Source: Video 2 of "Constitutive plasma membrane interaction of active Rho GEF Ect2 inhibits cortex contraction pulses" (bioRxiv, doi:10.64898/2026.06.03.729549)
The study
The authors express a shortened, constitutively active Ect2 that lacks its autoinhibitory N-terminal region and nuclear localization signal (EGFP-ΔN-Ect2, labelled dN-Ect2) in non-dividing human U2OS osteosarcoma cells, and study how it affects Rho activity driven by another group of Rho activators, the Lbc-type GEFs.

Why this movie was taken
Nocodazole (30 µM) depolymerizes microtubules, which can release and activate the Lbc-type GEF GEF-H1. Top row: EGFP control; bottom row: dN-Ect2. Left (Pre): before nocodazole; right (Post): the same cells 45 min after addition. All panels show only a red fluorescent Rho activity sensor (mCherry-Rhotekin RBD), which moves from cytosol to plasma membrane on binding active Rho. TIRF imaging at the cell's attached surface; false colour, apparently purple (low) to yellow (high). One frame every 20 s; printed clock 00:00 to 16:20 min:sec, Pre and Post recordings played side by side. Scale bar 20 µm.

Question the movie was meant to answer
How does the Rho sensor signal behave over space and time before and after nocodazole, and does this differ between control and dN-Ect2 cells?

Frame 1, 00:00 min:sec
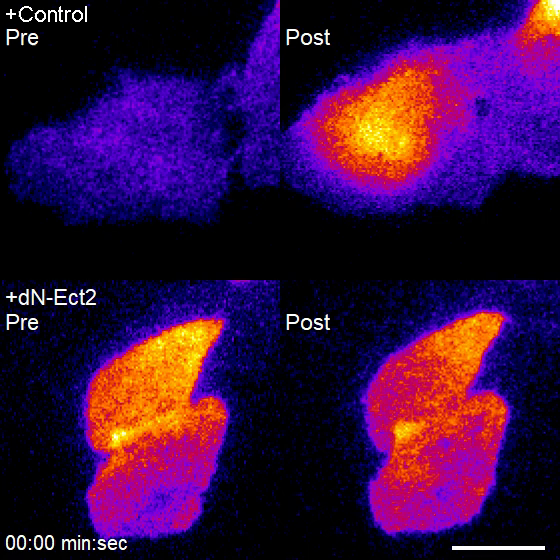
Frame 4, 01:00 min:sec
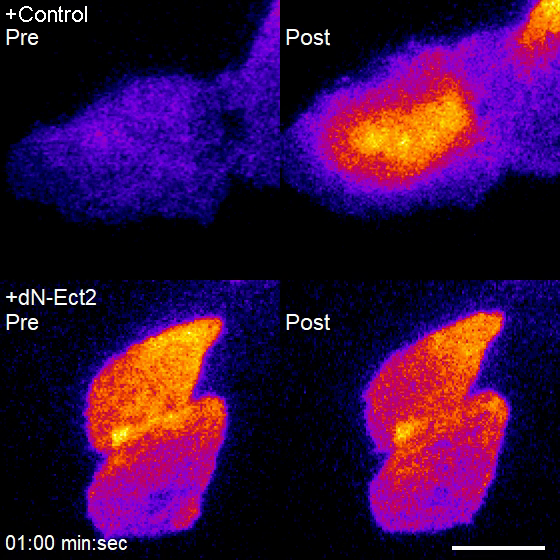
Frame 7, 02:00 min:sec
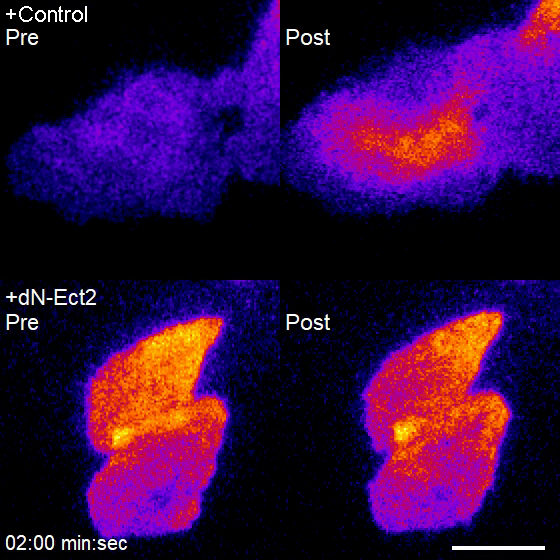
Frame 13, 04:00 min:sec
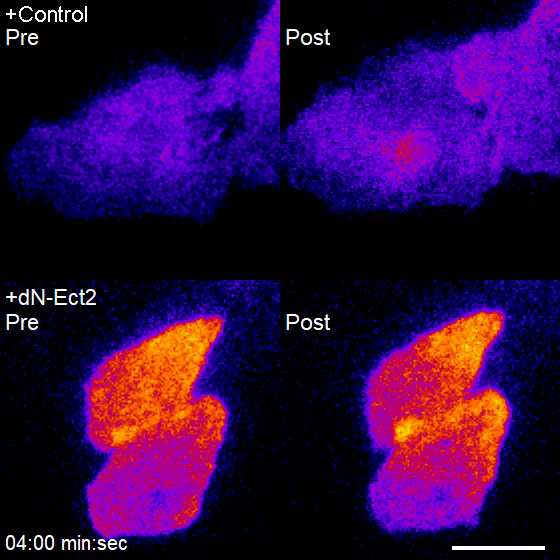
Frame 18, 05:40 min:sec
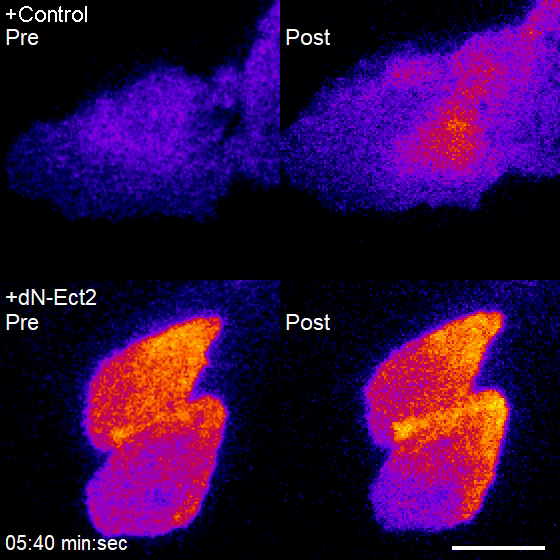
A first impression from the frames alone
Active Rho creeps around the periphery of a non-pulsing dN-Ect2 cell, in the same direction before and after nocodazole. Seen: before the drug, the high zone moves from the far flank (until about 08:00) to the free end, then to the focus-side flank (from about 13:20), while the far flank falls to about half. After the drug it moves from the focus side along the cell boundary to the far flank. Both fit one handedness around a persistent low centre. Known: excitable media can support waves that circle a non-excitable obstacle. Inference: constitutive GEF supply may not abolish the dynamics but shift them from whole-cortex pulses to a slow edge-bound rotor that does not need microtubules. Gain on one flank with loss on the other also fits competition for a limited Rho or GEF pool. The background expects a pulse/no-pulse comparison, not circling.

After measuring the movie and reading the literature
Slow edge-circling Rho wave beside a quiet cell
In 1 of the 2 cells shown to illustrate that active Ect2 silences Rho pulses, active Rho moves slowly part of the way around the cell edge before the drug and shifts along the edge again after it; such edge waves are already reported in the paper, but not for this nocodazole experiment.

Tests that would settle this were not possible or did not favour it. There is no membrane marker, no longer recording, no image of microtubules and no second cell with the drug. A permutation test of the rotation is not significant (p=0.14 before, 0.43 after), although it also misses an obvious rotor in Movie 5 (p=0.08).

The movie contrasts a control cell that pulses with Rho activity after nocodazole with two dN-Ect2 cells that do not. The first reader saw that in the lower one, 1 of 2, the bright zone creeps around the edge in the same direction in both recordings.

Before the drug this movement is there. The edge pattern moves clockwise by 289° in 16 minutes, robustly to band depth, centre and normalisation. The lower-right flank rises, then falls to about half its peak, while the left flank dims and recovers. Two modes share the variance 65/33, as in the paper's rotors. The touching upper cell changes about thirteen times less before the drug and nine times less after, so focus or bleaching across the field is not the main cause. The measured edge, however, moves out where the signal rises and in where it falls, so a contact change may contribute.

After the drug the claim is weaker. The pattern moves about 200° clockwise in 12 minutes, then its rotating part disappears and the bright zone slides back. One mode holds 89% of the variance: mostly a see-saw. Neither recording contains a full circuit, and agreement of two directions in one cell may be chance.

The behaviour is not new. The paper reports slow peripheral Rho waves in a subset of dN-Ect2 cells and circling myosin. All 5 other movies opened contain such a cell, 4 measured and one by eye. Three of the four measured turn clockwise and one counter-clockwise, so there is no common handedness. The proposed shift from pulses to edge waves is the authors' own; the obstacle and limited-pool mechanisms are untested.

What remains is small. In Fig. 2 the kymograph and intensity box lie only on the flat upper cell, and the passages read do not discuss peripheral waves in nocodazole. In this one cell, edge redistribution continues after the drug. I put 35% on its being the same wave persisting. Deciding it needs hour-long recordings of many strongly circling cells before and after nocodazole, with membrane and microtubule markers.

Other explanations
1. Contact, adhesion or focus change. For: the measured edge moves out where signal rises and in where it falls, in several sectors of both recordings; there is no membrane marker; the paper ties such waves to cell tilting. Against: flat neighbour; flank changes (down by half before, up by about a third after) persist in the deepest 14-28 pixel band. The test needed is a membrane marker, not available. About 20% as the main cause.
2. After the drug, a one-off see-saw seeded at the cell-cell boundary. For: 89% single mode, no circuit, backward drift. Against: trough moves in order around the edge. About 40%.
3. Same direction by chance: one cell, two recordings, an unrecorded gap. Random direction would agree half the time. Not excluded.
4. Rotor pinned on a non-excitable obstacle: untested here; the Movie 6 rotor turns about the cell centre with no visible obstacle.
5. Limited Rho or GEF pool: compatible, not discriminated; normalising by the edge mean itself creates reciprocity.

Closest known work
Nearest: the source preprint (opened): same construct, cells and same kind of circling edge wave. Left as new: only the description of edge redistribution in one cell after nocodazole.
PMC9206115 (opened in passages): non-importable Ect2 alone gives isolated low-amplitude Rho waves in frog oocytes; with RGA-3/4, spiral waves. Same: Ect2-driven Rho waves. Differs: oocyte cortex, no adherent edge.
Not opened, search openings only: PMC7710677 (GEF-H1 amplification and Rho dynamics; pulses rather than edge waves), PMC7380942 (propagating Rho GTPase waves in migrating cells), PMC5636809 (travelling contractility band in starfish oocytes), PMC12387757 (clockwise nuclear rotation in single epithelial cells).
No paper found in my searches described an Ect2-driven edge wave in nocodazole; the search was limited.

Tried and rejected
- Field-wide focus, bleaching or display change as main cause: rejected, neighbour flat after normalisation.
- Dependence on band, centre or normalisation: first-12-min direction robust in both recordings; full post-drug phase not robust (-26 to -402°).
- Universal clockwise handedness: rejected, Movie 5 turns counter-clockwise.
- Raw phase: dominated by a standing bias toward the cell-cell boundary.
- Swept phase or turn index alone: rejected as proof, since flat cells give up to -615° and the EGFP control 0.93 turns.
- Permutation test: did not support rotation in this cell, but too weak to refute it.
- Edge radii at sectors overlapped by the clock text before the drug were ignored.

